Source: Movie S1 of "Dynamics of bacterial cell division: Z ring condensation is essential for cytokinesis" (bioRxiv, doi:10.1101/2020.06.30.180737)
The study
The authors image proteins of the cell division machinery in living Bacillus subtilis, and change the levels of proteins that bind FtsZ, to learn how these proteins work together in division. FtsZ is a tubulin homologue whose filaments form a "Z ring" at midcell.

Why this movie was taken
It is the basic view of FtsZ in control cells (strain bAB219), before any FtsZ-binding protein is removed or overexpressed. FtsZ-mNeonGreen was induced with 20 µM IPTG for 2 hours. There is one panel, labelled S1, in greyscale; bright signal is FtsZ-mNeonGreen. Imaging is by TIRF microscopy, which mainly shows fluorescence close to the coverslip, so only the near side of each cell is seen well. Frames are 1 s apart for 100 s (100 frames; no clock is printed). Playback at 30 frames per second is 30x actual speed. Scale bar 5 µm.

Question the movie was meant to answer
Where is FtsZ in the cells, and does its signal change in position, shape or brightness over 100 s; if so, how?

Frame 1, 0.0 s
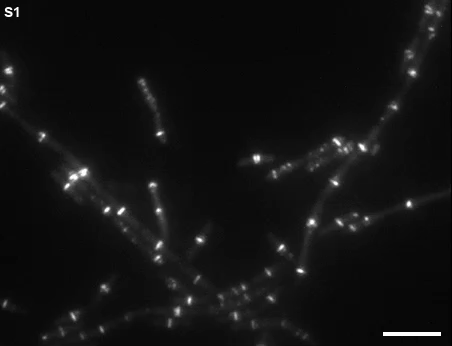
These are chains of rod-shaped Bacillus subtilis cells, and the signal reports where FtsZ-mNeonGreen has gathered near the lower membrane. FtsZ binds GTP and polymerizes into short filaments, which membrane-anchored partners such as FtsA, SepF and EzrA tether. Other work shows that these filaments treadmill, gaining subunits at one end and losing them at the other. They condense at midcell into a Z ring that recruits the enzymes building the septal wall. This control asks how FtsZ is arranged and rearranged over 100 s with its binding partners at normal levels.

At the start, most of the cells have concentrated FtsZ into compact bands lying across their long axis, as expected for the near arc of a Z ring. Along the curved chain in the close-up, bands recur about every 4 µm, consistent with roughly one division site per cell. The faint haze between them is probably unassembled or out-of-focus FtsZ. Other cells hold strings of dimmer spots or paired bands spread along their length, probably filaments not yet gathered into one ring, although remnants of an earlier division could look similar. The population therefore appears unsynchronized, with several assembly stages side by side. A single frame cannot show whether any filaments are treadmilling.

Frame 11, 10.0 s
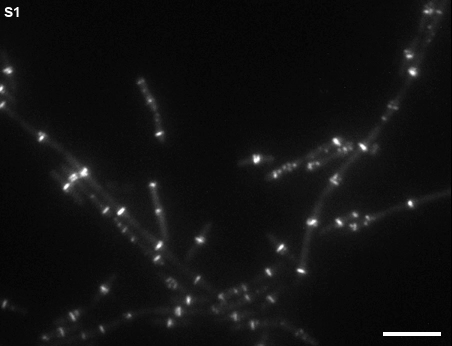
FtsZ is redistributing within division sites while most of the sites stay where they are. Compact bands barely shift over 10 s, but looser assemblies change their internal pattern. In the long curved chain, one band gradually resolves into two dimmer spots from about 5 s. Farther down the chain, another site gains a second spot beside its band by about 3 s and ends as a forked pair. In an adjacent cell, scattered dim spots give way to a brighter cluster. In the short isolated cell, a spot flares up near mid-length by about 10 s, where there was only dim signal, while the cluster at one end fades. Gains and losses side by side argue against focus drift or bleaching alone.

Treadmilling is the likely cause. At the roughly 30 nm/s reported for B. subtilis (PMC8079713), a filament would advance about 0.3 µm in 10 s, enough to reshape a band less than 1 µm wide. The stable bands may be equally dynamic, with overlapping filaments hiding the turnover. Filaments moving around the cell and out of the TIRF field could also contribute, and in this interval no focus moves far enough to be followed with confidence.

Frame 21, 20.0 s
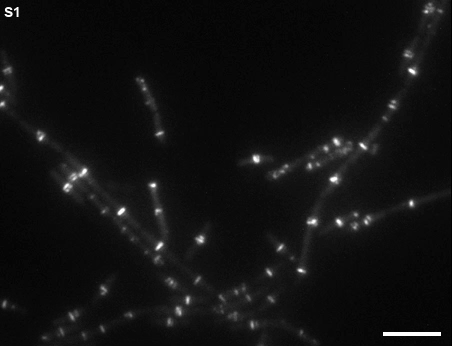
FtsZ filaments are regrouping within division sites, so the loosening seen earlier was reversible. The forked pair in the long curved chain draws together from about 11 s and is a single compact band by 15 to 17 s. Its signal rises by about half in 5 s, so the site gains FtsZ near the membrane as well as tightening. Farther up that chain, the site that had resolved into two dim spots stays faint until about 15 s, then regains brightness as two short, closely spaced bands. Elsewhere, FtsZ is lost: the spot that flared at mid-length in the short isolated cell is gone by about 13 s while spots near one end strengthen, yet the band at its other end persists.

Filaments probably treadmill into overlap and then out again, with crosslinkers such as ZapA and SepF helping to hold them together when they meet. In nascent rings seen end-on in other work, treadmilling filaments collide and aggregate in this way (PMC8079713). Arrival of filaments from the far side of the cell would also brighten a site in TIRF. Local brightening argues further against bleaching alone. The compact bands barely shift, so the sites outlast the arrangements inside them; whether these sites are maturing into rings or merely fluctuating is unclear.

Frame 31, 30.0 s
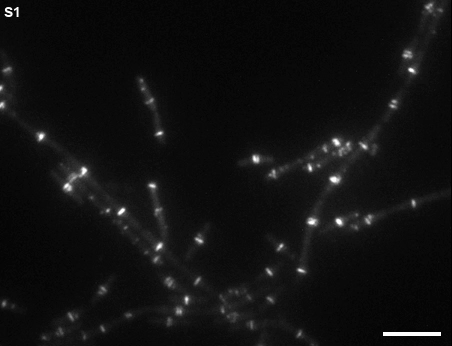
FtsZ is moving around the cell as it regathers at a site that had emptied, the clearest sign of treadmilling so far. In the short isolated cell, a faint focus reappears at mid-length from about 20 s, brightens, and shifts toward the opposite edge, so that by 30 s it forms a transverse band with a dimmer tail. Its shift of roughly 0.3 µm in 10 s, near 30 nm/s, matches the treadmilling speed reported for B. subtilis (PMC8079713). It is probably a filament or small bundle growing at one end and shrinking at the other, because whole rings and the cell itself stay still meanwhile.

In the long curved chain, the small satellite below the paired bands shifts about 0.2 µm across its cell around 22 to 25 s as it fades, and is almost gone by 30 s, while the pair persists. It therefore probably treadmilled toward the edge of the TIRF field and shrank or left, rather than sliding into the pair. In the cell with the string of spots, FtsZ becomes concentrated near one end as the spots farther along fade. Return to the same position suggests that some positional cue remains; Min proteins and nucleoid occlusion restrict assembly in B. subtilis, though neither is visible here. Most compact bands keep their place, although a few dim.

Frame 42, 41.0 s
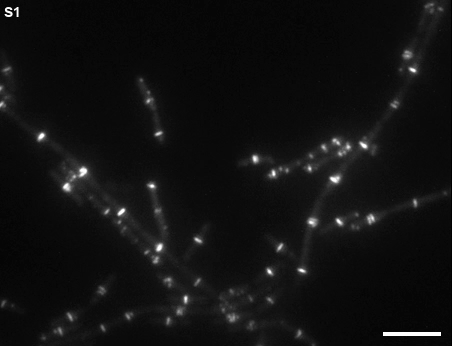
FtsZ is being realigned into transverse bands at some sites while it loosens at others. In the side chain, the irregular cluster beside the dim satellites sharpens by about 36 s into two parallel bands across the cell, roughly 0.4 µm apart, which persist to 41 s. The site where the two chains meet also strengthens into a crisp transverse band. In the cell with the string of spots, by contrast, the brightest cluster splits and dims, and two small spots become distinct beside the end cluster by 39 to 41 s.

Septum growth takes minutes, so the paired bands probably reflect filaments rearranging at the membrane, bundled into two groups not yet merged. Alignment across the cell fits filaments that follow the direction of greatest membrane curvature, and other work proposes that treadmilling also dissolves misaligned filaments (PMC11473364). In the short isolated cell, the focus that had crossed to one edge fades from about 36 s as a second, beside it across the cell, strengthens. The mid-length site thus stays bright to 41 s while its filaments appear to be replaced, and a new spot forms about 0.7 µm away. Compact bands keep their place in their cells, but the side chain has carried its bands about 0.5 µm outward, probably by elongation or sliding of the chain.

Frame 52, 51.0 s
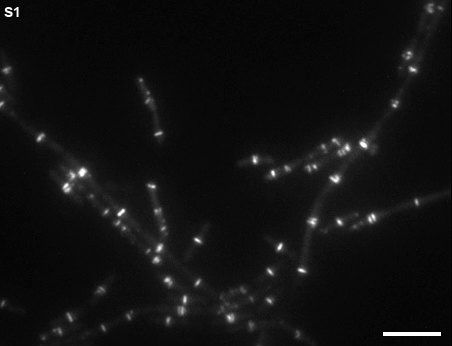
FtsZ is condensing at some sites while it opens up at others. In the cells flanking the long chain, a site made of two closely spaced spots tightens from about 46 s into one brighter, compact focus, and the loose cluster at the next site also becomes more compact. Just up the chain, two spots strengthen while fainter ones between these sites fade, so FtsZ becomes more concentrated there, although no filament can be followed moving from one place to the other. Conversely, a previously solid, bright site in the neighbouring crowded cells resolves from about 46 s into two parallel bands.

In the cells with strings of spots, one cluster becomes a distinct pair about 0.5 µm apart, while two small spots near the end give way to a single brighter one. Opposite changes in neighbouring cells point to local filament turnover and bundling rather than a population-wide signal. The side chain's paired bands still have not merged after at least 15 s, so crosslinking may hold each bundle together without quickly joining the two.

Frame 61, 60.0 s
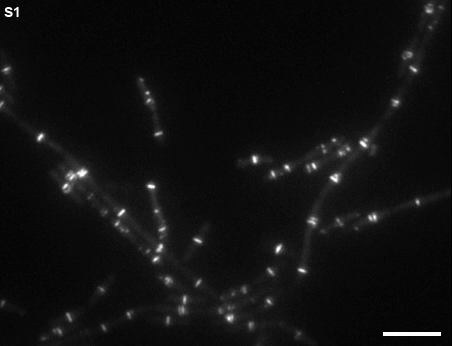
FtsZ keeps turning over at the less compact sites, leaving one and gathering at another within seconds. Beside the long curved chain, a previously compact, bright focus dims by about 54 s and is a faint, loosened cluster by 60 s, so a condensed site is not necessarily committed to becoming a ring. In the cells with strings of spots, by contrast, a dim site brightens into a transverse band by about 56 s and stays. Where the two chains meet, a second band becomes distinct about 0.4 µm from the established one by 58 s, and in the short isolated cell a spot beside the mid-length band strengthens from about 53 s. In a short cell abutting another chain, the mid-length cluster shrinks to a small spot while a neighbouring site sharpens into a band.

These speeds fit FtsZ's subunit exchange, with half-times near 8 s in photobleaching studies of B. subtilis, although filaments leaving the TIRF field could also dim a site. Farther up the long chain, a cluster of spots opens into a ring-like outline, probably filaments spread around a local gap. The side chain's paired bands remain separate after about 24 s, and most compact bands hold position.

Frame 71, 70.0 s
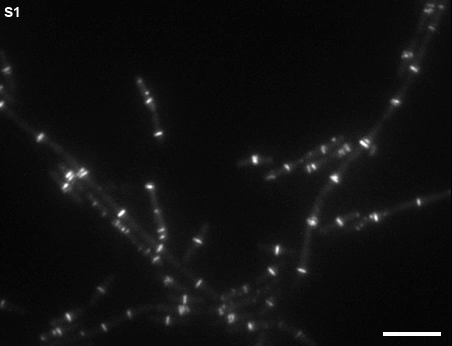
FtsZ is gathering into single bands at several loosely organized sites, while one well-formed site comes apart. In the long curved chain, two closely spaced bands draw into one compact focus from about 65 s, and the ring-like outline farther up closes into a small cluster by 70 s, so that open arrangement was temporary. In the side chain, one of the paired bands now dominates. Fusion or loss of its partner could explain this, so the separation was not permanent. The irregular cluster beside it sharpens into a transverse band.

In the cells with strings of spots, by contrast, the bright end band dims from about 60 s to a faint streak by 68 s, while its neighbour persists. FtsZ there probably disassembled, dispersed or moved out of the TIRF field, so even a well-aligned band can be lost in under 10 s. Elsewhere, a second band appears beside an existing one by 65 s. Near the lower end of the long chain, a cell swings by nearly 20° between about 59 and 61 s, and its compact band turns with it. Its ring therefore stays fixed to the cell and transverse to it; the swing is probably mechanical, perhaps a release from neighbouring cells, rather than FtsZ movement. Most compact bands hold position.

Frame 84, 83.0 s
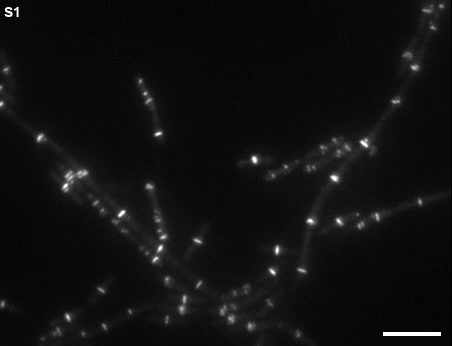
FtsZ is condensing into a band at one loose site and building up at another, while weakly organized bands nearby are dispersing. In the long curved chain, the diffuse cluster at one site tightens from about 74 s into a bright, compact transverse band by 76 s, which lasts to 83 s. In the side chain, dim satellites beside the established band strengthen from about 76 s into a closely spaced pair by 81 s. FtsZ can therefore gather within seconds where only scattered spots were visible, probably as short filaments capture subunits and align, although filaments arriving from the far side could also contribute.

In the cells with strings of spots, the reverse happens: a transverse band fades to a small spot, a nearby pair dims, and the streak at the end breaks into a loose cluster. Local disassembly could free subunits for reuse nearby, but no transfer is visible. Most compact bands still hold position, consistent with crosslinked filaments retaining a site despite turnover.

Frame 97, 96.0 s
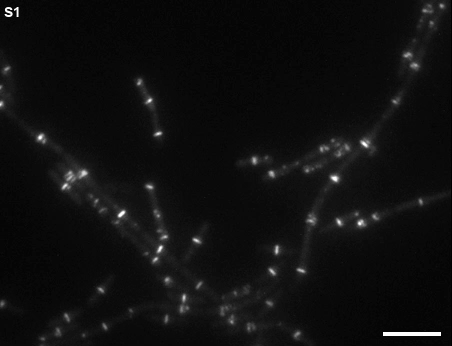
FtsZ keeps exchanging between tight and loose arrangements, and even bright sites can open up. In the long curved chain, one solid, compact band loosens from about 90 s and by 94 to 96 s is several dimmer, closely spaced bands. Its filaments probably unbundled and spread along the cell, since FtsZ remains at the site. In the side chain, the dim pair condenses into a bright cluster by about 90 to 92 s, while the neighbouring transverse band breaks into spots.

In the cells with strings of spots, FtsZ regathers at the end site by 90 s, so the earlier loss there was temporary rather than final. The short cell beside them gains a satellite spot about 1 µm from its band by 90 s as the band weakens, perhaps from filaments nucleating or escaping nearby. The short isolated cell loses an intermediate spot but keeps its mid-length band. Many compact bands still hold position, so site positions generally outlast their filament arrangements.

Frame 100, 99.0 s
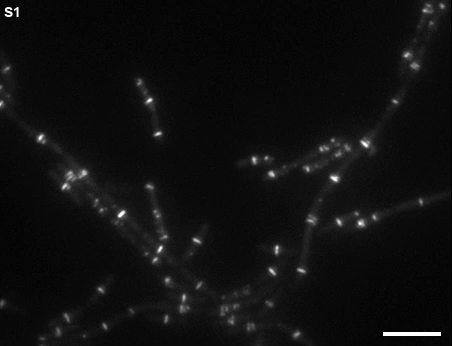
FtsZ is still nucleating or gathering away from established sites, while the strongest bands stay put. In the short cell beside the cells with strings of spots, the satellite brightens by 98 to 99 s while the main band remains, though clearly dimmer than before. A faint new spot appears about 1.3 µm from the single band of another cell, and dim intermediate spots return in the short isolated cell. These are probably short filaments growing at the membrane or entering the TIRF field; 3 s is too brief to tell whether they will last.

One compact transverse band, in the cell that swung earlier, resolves into two beads across the cell by 98 s, as expected if filaments are unevenly distributed around a ring. The loosened site in the long curved chain has not recondensed.

Over the whole movie, FtsZ mostly keeps its division sites but rearranges within them in seconds, especially at loose sites. At several loose sites, foci or the brightest part of a band shifted across the cell at about 20 to 30 nm/s, in either direction, as treadmilling predicts. In compact bands any such motion stayed hidden, and no ring was followed through to constriction.

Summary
FtsZ polymerizes into membrane-tethered filaments that gather at division sites, where crosslinkers bundle them while subunits turn over. At 0 s most cells already had compact transverse bands, while others had strings of dim spots. Loose sites rearranged within seconds: in the long curved chain, a band split by 10 s and a forked pair recondensed by 15 to 17 s. In the short isolated cell, a mid-length spot flared at 10 s and was gone by about 13 s; from 20 s a new focus crossed the cell at about 30 nm/s and rebuilt a band by 30 s, which fluctuated and was bright at 99 s. Condensation was not one-way: a compact focus loosened by 54 to 60 s, an end band dispersed by 68 s and regathered by 90 s, and a solid band opened by 94 to 96 s. The strongest bands persisted throughout. Neighbouring sites changed in opposite directions, which argues against bleaching (about a fifth of the total signal) or focus drift as the main cause. Foci shifting across the cell at the speed reported for treadmilling (PMC8079713) support treadmilling; reversible bundling is inferred from other work.

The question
FtsZ lies in transverse bands at roughly one site per cell along the chains, with strings or clusters of spots in other cells. Its signal changes in shape and brightness within seconds, splitting, merging, fading and recovering, whereas well-formed sites keep their place within the cell. The movie answers this clearly for location and rearrangement: the 0, 30 and 99 s frames show the isolated cell going from a string to a band, and 90 to 96 s shows a bright band loosening. At loose sites, FtsZ also moves around the cell, in either direction, at about 20 to 30 nm/s. The answer is only partial for mechanism: filament ends and subunits are not resolved, compact bands hide their internal motion, the far side of each cell is poorly seen, and 100 s is too short to follow a ring to constriction.

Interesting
First, division sites travel with their cells. Bands along the long curved chain are displaced progressively more with distance from its lower end, and the summed spacing grows by roughly 3% from 0 to 99 s, which would imply a doubling time of about 30 to 40 minutes if it is elongation. The side chain carries its outer bands about 1 µm past a neighbouring cell, and a cell near the lower end of the long chain swings by nearly 20° within 2 s at about 60 s with its band still transverse. Confidence is moderate for growth, since bending or sliding could contribute; a membrane or wall marker over longer imaging would test it.

Second, some sites hold two parallel bands about 0.4 µm apart, in one case for over 24 s before one dominated. Bundles might resist merging until crosslinking is sufficient. The pairing is clear, but its meaning is speculative; super-resolution tracking while varying ZapA or SepF would help.

Third, by 90 s a satellite spot appears between the mid-length band and one end of a short cell, and it brightens by 99 s as the band dims. FtsZ may briefly escape positional control. Confidence is low; imaging with labelled Min proteins and DNA, and in *min* mutants, would test it.

